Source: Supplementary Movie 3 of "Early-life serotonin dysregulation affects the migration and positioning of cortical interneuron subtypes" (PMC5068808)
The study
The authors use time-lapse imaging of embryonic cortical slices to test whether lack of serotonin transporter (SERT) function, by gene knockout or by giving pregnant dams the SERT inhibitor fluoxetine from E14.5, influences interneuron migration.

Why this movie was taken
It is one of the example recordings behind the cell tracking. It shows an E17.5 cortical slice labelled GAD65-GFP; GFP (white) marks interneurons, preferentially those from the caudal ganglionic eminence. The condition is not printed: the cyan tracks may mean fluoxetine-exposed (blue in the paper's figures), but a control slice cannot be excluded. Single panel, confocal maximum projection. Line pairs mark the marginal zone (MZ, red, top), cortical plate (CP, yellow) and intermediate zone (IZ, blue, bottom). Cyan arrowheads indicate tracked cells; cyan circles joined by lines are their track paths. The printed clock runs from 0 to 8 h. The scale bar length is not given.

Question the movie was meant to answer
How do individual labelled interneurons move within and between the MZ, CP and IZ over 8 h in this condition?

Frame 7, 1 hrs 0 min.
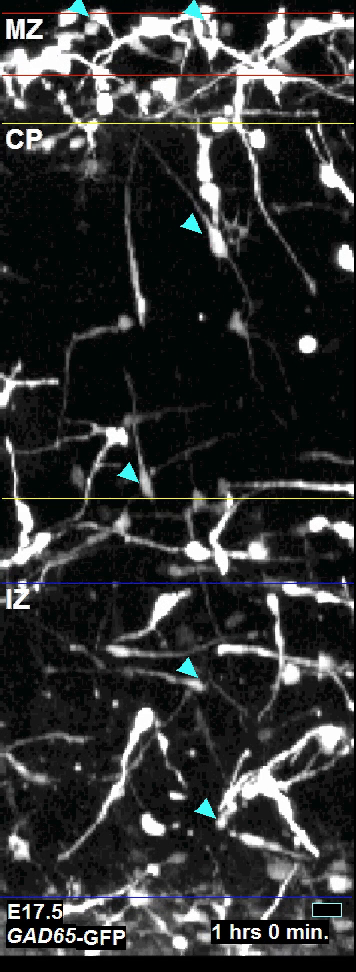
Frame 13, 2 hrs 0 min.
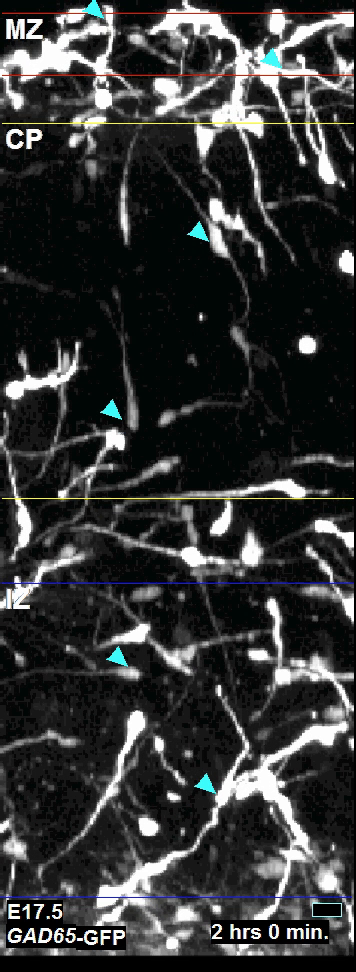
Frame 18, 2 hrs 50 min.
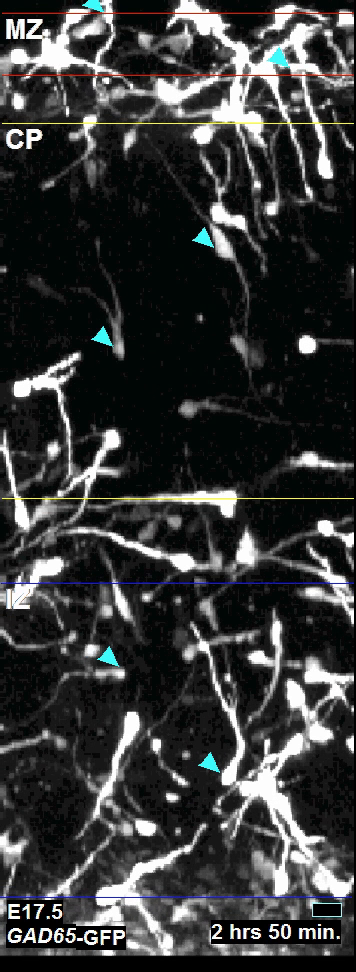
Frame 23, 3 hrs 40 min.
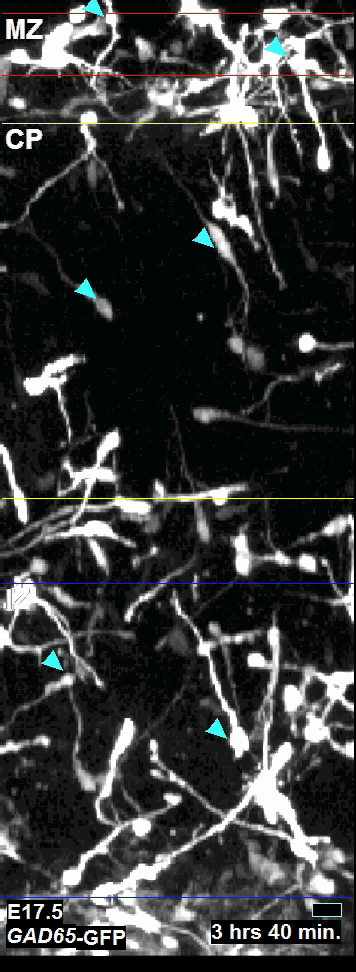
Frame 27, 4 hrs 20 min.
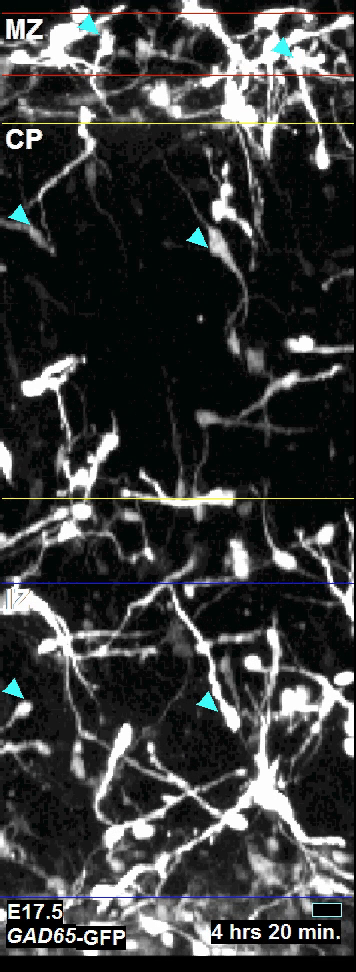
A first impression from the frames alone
An untracked IZ cell reverses polarity completely and then crosses from the IZ into the cortical plate. Seen: for about 4 h the soma sits at the pial end of a long ventricle-directed process and creeps slightly deeper. A thin pia-directed spike appears on the pial face of the soma by 2 h 40 and stays short until 4 h 20. By 4 h 40 it has become a process passing the IZ border, longer still at 4 h 50. The deep process is gone by 5 h 50, the soma then climbs, and it is in the lower plate by about 7 h 20-7 h 40. The notes describe the climb but not the reversed history. This is a fuller reversal than the deep IZ cell's, because translocation follows, and it supplies the IZ-to-CP crossing that no tracked cell completed. Inference: the spike may be a long-held rear protrusion that becomes the leading process after a late trigger, rather than a front built de novo.

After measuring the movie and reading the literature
A migrating brain cell swaps front and back
One young inhibitory neuron that had been creeping toward the inside of the developing mouse cortex kept a short stub at its back for about two hours, appears to have grown that stub into a new front within about 20 minutes, lost its old front and travelled outward into the cortical plate.

What cannot be tested comes first. The movie is one saturated projection without membrane or centrosome markers, so whether the rear stub and the new front are the same protrusion, and what triggers the change, stay open. Rear stubs that did not lead to reversal were not counted.

The first reader's cell is real: one cell. In the upper intermediate zone an untracked interneuron begins with its soma just below the zone border and a long tapering process aimed at the ventricle. Over about three hours the soma follows that process slowly, its pial end moving about 32 pixels deeper between frames 8 and 21. It then stands still until about frame 34.

As the soma sinks, a thin neck appears on its pial side. It is recognisable at frames 16-17 and stays 13-20 pixels long until frame 27. Its tip sinks a little until frame 19 and then holds, which fits a rear process left behind. At frame 28 it starts to grow; at frame 29 it ends in a small fork at the zone border; at frame 30 it meets the neighbour above. The deep process thins at frames 29-30 and is gone by frames 34-35, though a crossing cell blurs the exact moment. The soma then climbs about 180 pixels in 2 h 20 min, its base at the border at frames 40-41 and in the plate from frame 47.

The main danger is overlap with a neighbour that is also climbing. The gap is still dark between the forked tip and the neighbour at frame 29, and the line remains after the neighbour has left, when this soma enters it. One reversing cell is very likely. That the stub became the front is likely but inferred.

In Movie 2, which matches the control in Fig. 1c, one tracked cell does the mirror image: rear stub, elongation, loss of the old process, return. It had been multipolar earlier. I found no clear case in Movies 1 or 4, sparsely sampled. The tally is two cells in four movies, and no drug effect is suggested.

The paper plots crossing between zones as fractions and draws out-and-back tracks, but does not discuss process exchange. Reversal through a new soma-derived process with retraction of the old one is described; frequent reversals in control cells and ventricle-directed or turning cells are also known. This is a clean new example of known behaviour. Only the long-standing rear stub is left as possibly new, on two cells.

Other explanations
(a) The radial line at f29-34 is a neighbour's trailing process growing down. For: it joins the neighbour's soma at y~560 in f30. Against: at f28 the gap is dark; at f29 the forked tip at 582 is separated from the neighbour by dark pixels (24-26); the line stays after the neighbour leaves (f35-36) and this soma enters it. ~8%.
(b) The climbing soma is another cell. Against: no second soma seen; the bulge stays at ~635-640 through f23-f35, then moves steadily. ~7%.
(c) The deep process belongs to the deep bright cell. Partly true below y~720 after f20, where a separate fibre grows up. The upper part belongs to this cell from f1, so the reversal stands.
(d) A new front growing beside an unrelated remnant stub. Cannot be excluded without membrane or centrosome label; ~25%.
(e) Contact with the deep cell's fibre stalls the cell: the soma stops at f21 as that fibre meets its process (f19-21). One coincidence in projection, untested.
(f) Slice-wide late turn to pia-directed movement: many cells look radial late in Movies 1, 2 and 3, by eye, not counted. It could be the cause, and would not replace the main reading.
(g) Fluoxetine effect: not supported. The condition is not printed, and a control cell also reverses.

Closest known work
Nearest: PMC10695954 (opened at passages): branches formed from the soma/swelling let the centrosome select a new leading process while the former one retracts, including polarity reversals. Same class of event. Left over here: a rear stub that stands ~2 h before it lengthens, and entry from IZ to CP by the same cell; not found in the passages read, which are not the whole paper.
PMC11412908 (opened at passages): control MGE cells show frequent, short reversals; active PAK3 raises reversals and radial entry to the CP. Differs: MGE cells in co-cultures and grafts; no rear stub in the passages read.
PMC1950908 (opened at passages): 20.6% of IZ interneurons move toward the ventricle, 14.7% turn back after contacting radial glial strands, 13.9% change to radial; cites ventricle-directed cells that retract the process and return to the CP. Differs: here the turn is in the upper IZ, without ventricular contact.
PMC7642122 (opened at passages): JNK block moves the centrosome into the trailing process; a possible mechanism, not shown here.

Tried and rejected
Repeated frames and overlay as causes; drift, only by stationary neighbours, since the landmark test failed for lack of signal. Neighbour's process growing down. Soma swap. Automatic width tracing jumped to a neighbouring bundle from f31 and at f17 and f26-30 near y 663-671, so those values were discarded. Automatic tip values from f30 include the neighbour and were not used. A fluoxetine-specific reading was dropped. A claim that the spike tip is stationary throughout was narrowed to f19-f27. Not run: a count of all rear stubs and their outcome; z-stack and centrosome tests, which this file cannot give.

